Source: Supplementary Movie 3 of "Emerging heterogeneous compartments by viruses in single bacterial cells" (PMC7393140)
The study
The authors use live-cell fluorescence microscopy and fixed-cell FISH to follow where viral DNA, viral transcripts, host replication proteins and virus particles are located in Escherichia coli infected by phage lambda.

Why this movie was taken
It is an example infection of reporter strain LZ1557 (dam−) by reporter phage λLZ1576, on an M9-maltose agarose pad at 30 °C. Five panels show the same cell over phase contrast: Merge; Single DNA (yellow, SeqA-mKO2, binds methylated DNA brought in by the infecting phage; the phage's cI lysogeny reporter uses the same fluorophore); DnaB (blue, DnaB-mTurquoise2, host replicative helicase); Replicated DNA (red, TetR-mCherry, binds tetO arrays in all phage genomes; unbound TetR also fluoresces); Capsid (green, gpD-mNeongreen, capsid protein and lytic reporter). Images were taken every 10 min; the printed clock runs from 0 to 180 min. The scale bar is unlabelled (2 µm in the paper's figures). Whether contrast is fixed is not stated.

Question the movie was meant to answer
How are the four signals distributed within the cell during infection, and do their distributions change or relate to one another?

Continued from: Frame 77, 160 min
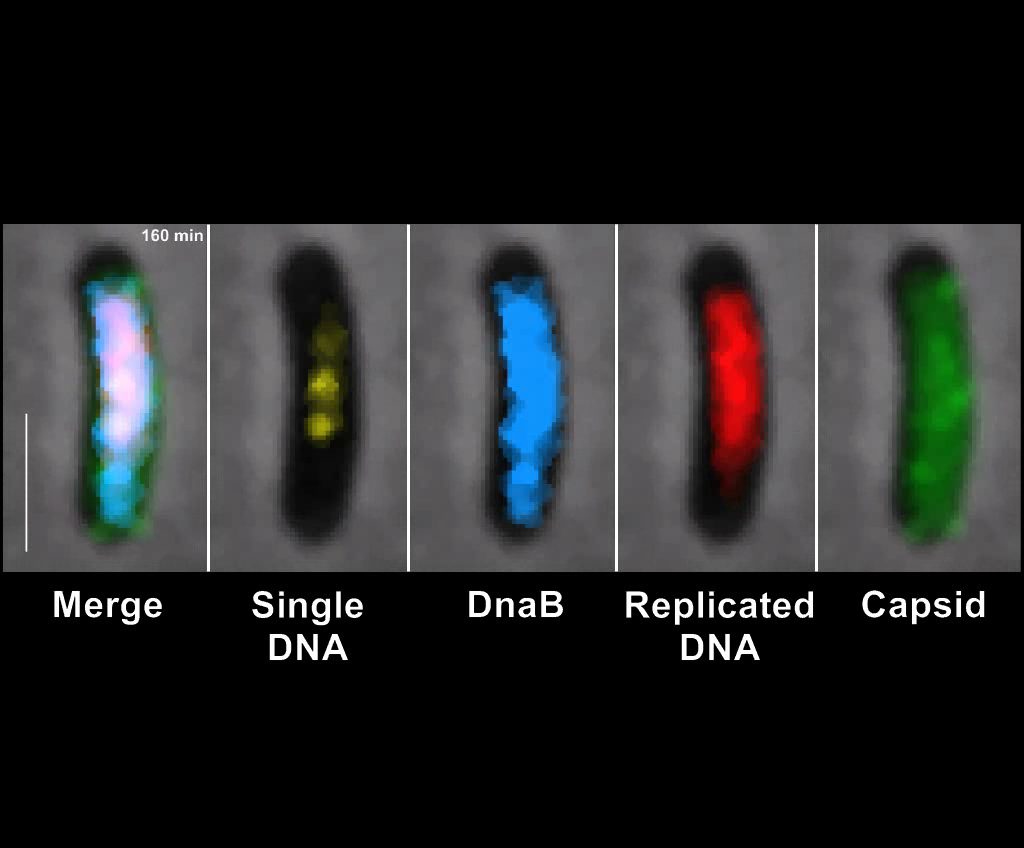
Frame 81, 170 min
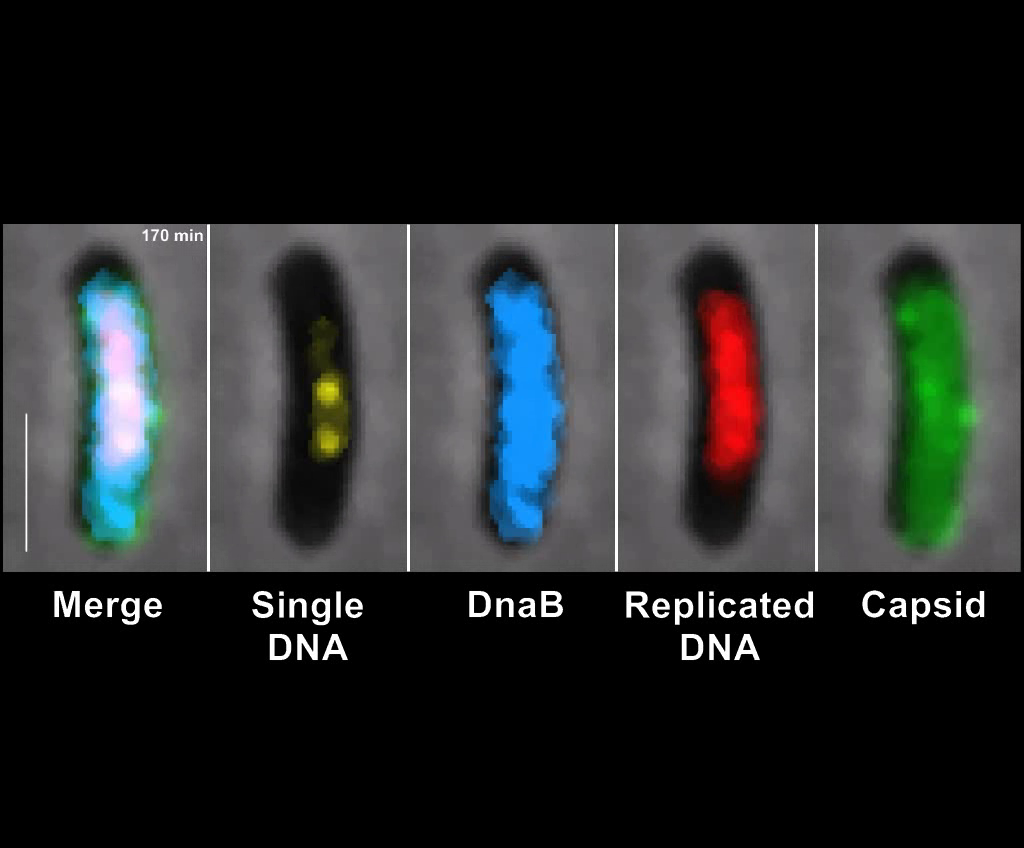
The infected cell is probably still turning late protein into phage heads. gpD has brightened cell-wide, and the broad patch at the midcell edge has condensed into a compact focus just outside the TetR domain, with weaker foci inside midcell and near the pole where the genome pool began. gpD has gathered at this edge since 150 min, which adds some support for head assembly, although an aggregate at the cell's flank remains possible.

The genome pool has advanced a little: TetR is brighter in the section beyond midcell and now ends in a sharper edge, while the far pole stays nearly empty of it. DnaB signal nevertheless fills almost the whole cell, far beyond the genomes. Because this channel also floods uninfected and lysogenic cells late in their movies, most of that far signal should not be read as helicase at phage forks. It also bulges at the gpD edge focus, so spillover from that channel could contribute, besides saturation.

SeqA keeps two similar midcell foci, slightly farther apart and joined by a dim bridge, while the diffuse third patch has faded. All of it lies within the TetR domain. The host remains unlysed.

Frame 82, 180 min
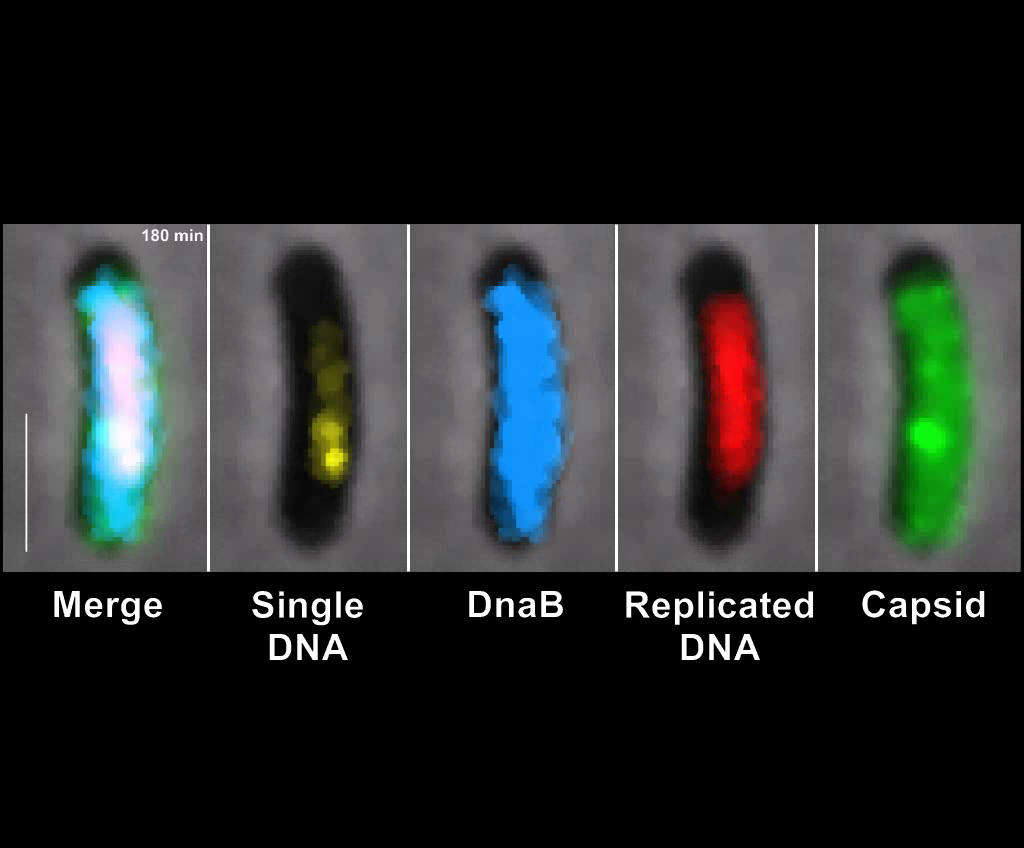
The infected cell has probably concentrated phage heads into one large cluster. gpD now forms its brightest and largest focus yet, across the cell's midline from the edge focus seen at 170 min, which is gone. The new focus lies just past midcell, in the half the genome pool entered later, and overlaps the side of the TetR domain, as expected if heads fill beside the genomes they package. It could instead be an aggregate, and the changing positions argue against one fixed assembly site. Total gpD signal has risen by more than a third in 10 min, so late protein is probably still accumulating.

TetR reaches a little farther toward the emptier pole. SeqA now has one bright focus nearer that pole, a weaker neighbour partly overlapping gpD, and a broad, dim trail back through the older part of the genome pool. That trail stays within the TetR domain and is absent from the far pole, where gpD is plentiful, so spillover from gpD or a cell-wide cI reporter explains it poorly. SeqA weakly held by the mass of unmethylated phage DNA is more likely, and the trail is not a count of parental strands. DnaB signal still fills most of the cell, but saturation and late background hide any clusters. The host remains unlysed at the movie's end, so release of virus is not shown.

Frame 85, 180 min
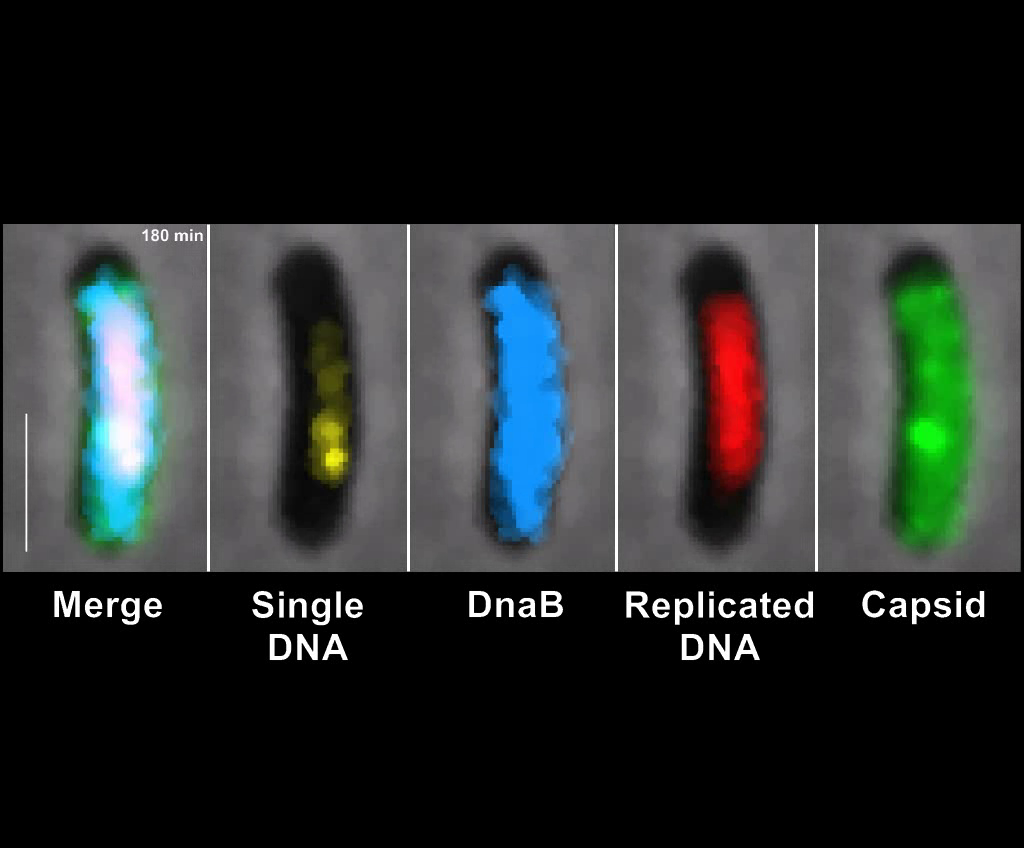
The infection has not advanced: the clock still reads 180 min and SeqA, DnaB, TetR and gpD are distributed as before, so this is the last time point held on screen. The large gpD cluster therefore rests on one image, and neither its persistence nor lysis can be tested.

Across the whole movie, this cell followed a lytic course in which phage DNA and helicase were first seen together at 20 min, when SeqA first became compact. A local TetR-marked genome pool then grew around them from about 60 to 70 min, and gpD appeared only later, gathering in or beside that pool. Phage replication thus probably built its own territory, which spread along the cell but still leaves the far pole poor in TetR. The bright SeqA foci, probably parental strands, stayed within or at the edge of this territory while moving, parting and meeting again; the dim SeqA seen late through the pool may be weak binding to new phage DNA. DnaB's late spread over the whole cell is not reliable evidence of recruitment, because uninfected cells brighten in that channel too. Whether one phage or two infected this cell, and whether the gpD foci are filled heads, remain open.

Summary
Lambda brings in DNA that host machinery copies, and the copies can then feed late expression and virus assembly. Here SeqA was broad at 0 and 10 min, much as in uninfected cells, then formed a compact focus at 20 min, the first clear sign of phage DNA, with DnaB almost on it. They remained close through 30–50 min, as expected if lambda P delivers helicase to phage origins, although DnaB nearly vanished at 60 min before returning at 70. TetR, cell-wide at first, became enriched beside them from 60–70 min and formed a clear patch by 100, so new tetO-bearing genomes were probably accumulating there. From 120 min this domain spread along the cell. Bright SeqA foci parted and met repeatedly within or beside it. gpD appeared faintly at 120 min and was clear by 130, supporting a lytic course. It formed foci from 140 min and a large one at 180, perhaps phage heads. The host did not lyse. One versus two infecting phages remains unresolved.

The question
The movie answers this partly. The signals are unevenly distributed and related through much of infection. At 0 min SeqA is a broad patch in one half and DnaB is strongest near midcell; from 20 min compact SeqA and DnaB foci lie together. At 100 min TetR is enriched around both, consistent with replication beginning where phage DNA met helicase. By 120–140 min DnaB and TetR share one territory with SeqA in or beside it, and gpD then forms foci within and beside it. At 180 min the main gpD focus overlaps the TetR domain's side. Other movies of the paper help: a lysogenic cell forms no TetR domain, and another lytic cell forms two separate ones, each with DnaB. Late comparisons are limited: the DnaB channel also brightens in uninfected and lysogenic cells, free TetR dims without infection, and dim late SeqA follows the whole TetR domain. One cell cannot establish generality, and overlap does not prove replication or packaging.

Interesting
1. The host lengthened by about 45% by 100 min (about 2.7 to 3.9 µm, if the bar is 2 µm), but by only 55% at 180, whereas an uninfected cell roughly doubled and kept growing. Infection may therefore stop growth late. A division block is less certain: that uninfected cell did not clearly separate either, though an infected cell already constricted at 0 min stayed undivided at 180. Lambda Kil blocks FtsZ rings [PMC3961180], and P alone causes filamentation [PMC4926192]. Compare phages lacking kil and many uninfected neighbours.

2. By 180 min TetR is sparse at the far pole, although gpD extends into it. The gap at the other pole was already there at time zero, so it is uninformative. The far end may hold displaced host chromosome: in another movie of the paper the host attB locus stays outside the phage DNA zone, and attB shifts toward the poles in lytic cells [PMC5300877]. I am moderately confident in the pattern. Test with a nucleoid label in this strain and FISH for phage DNA.

3. gpD foci changed places between 140, 150, 170 and 180 min, switching flanks of the cell. Heads may assemble at several sites, or clusters may move and merge; similar foci were suggested to be assembly centres [PMC5303824]. I have low confidence in either, because 10-min sampling and focus shifts could mislead. Test with faster three-dimensional imaging, electron microscopy, and mutants blocked in packaging.

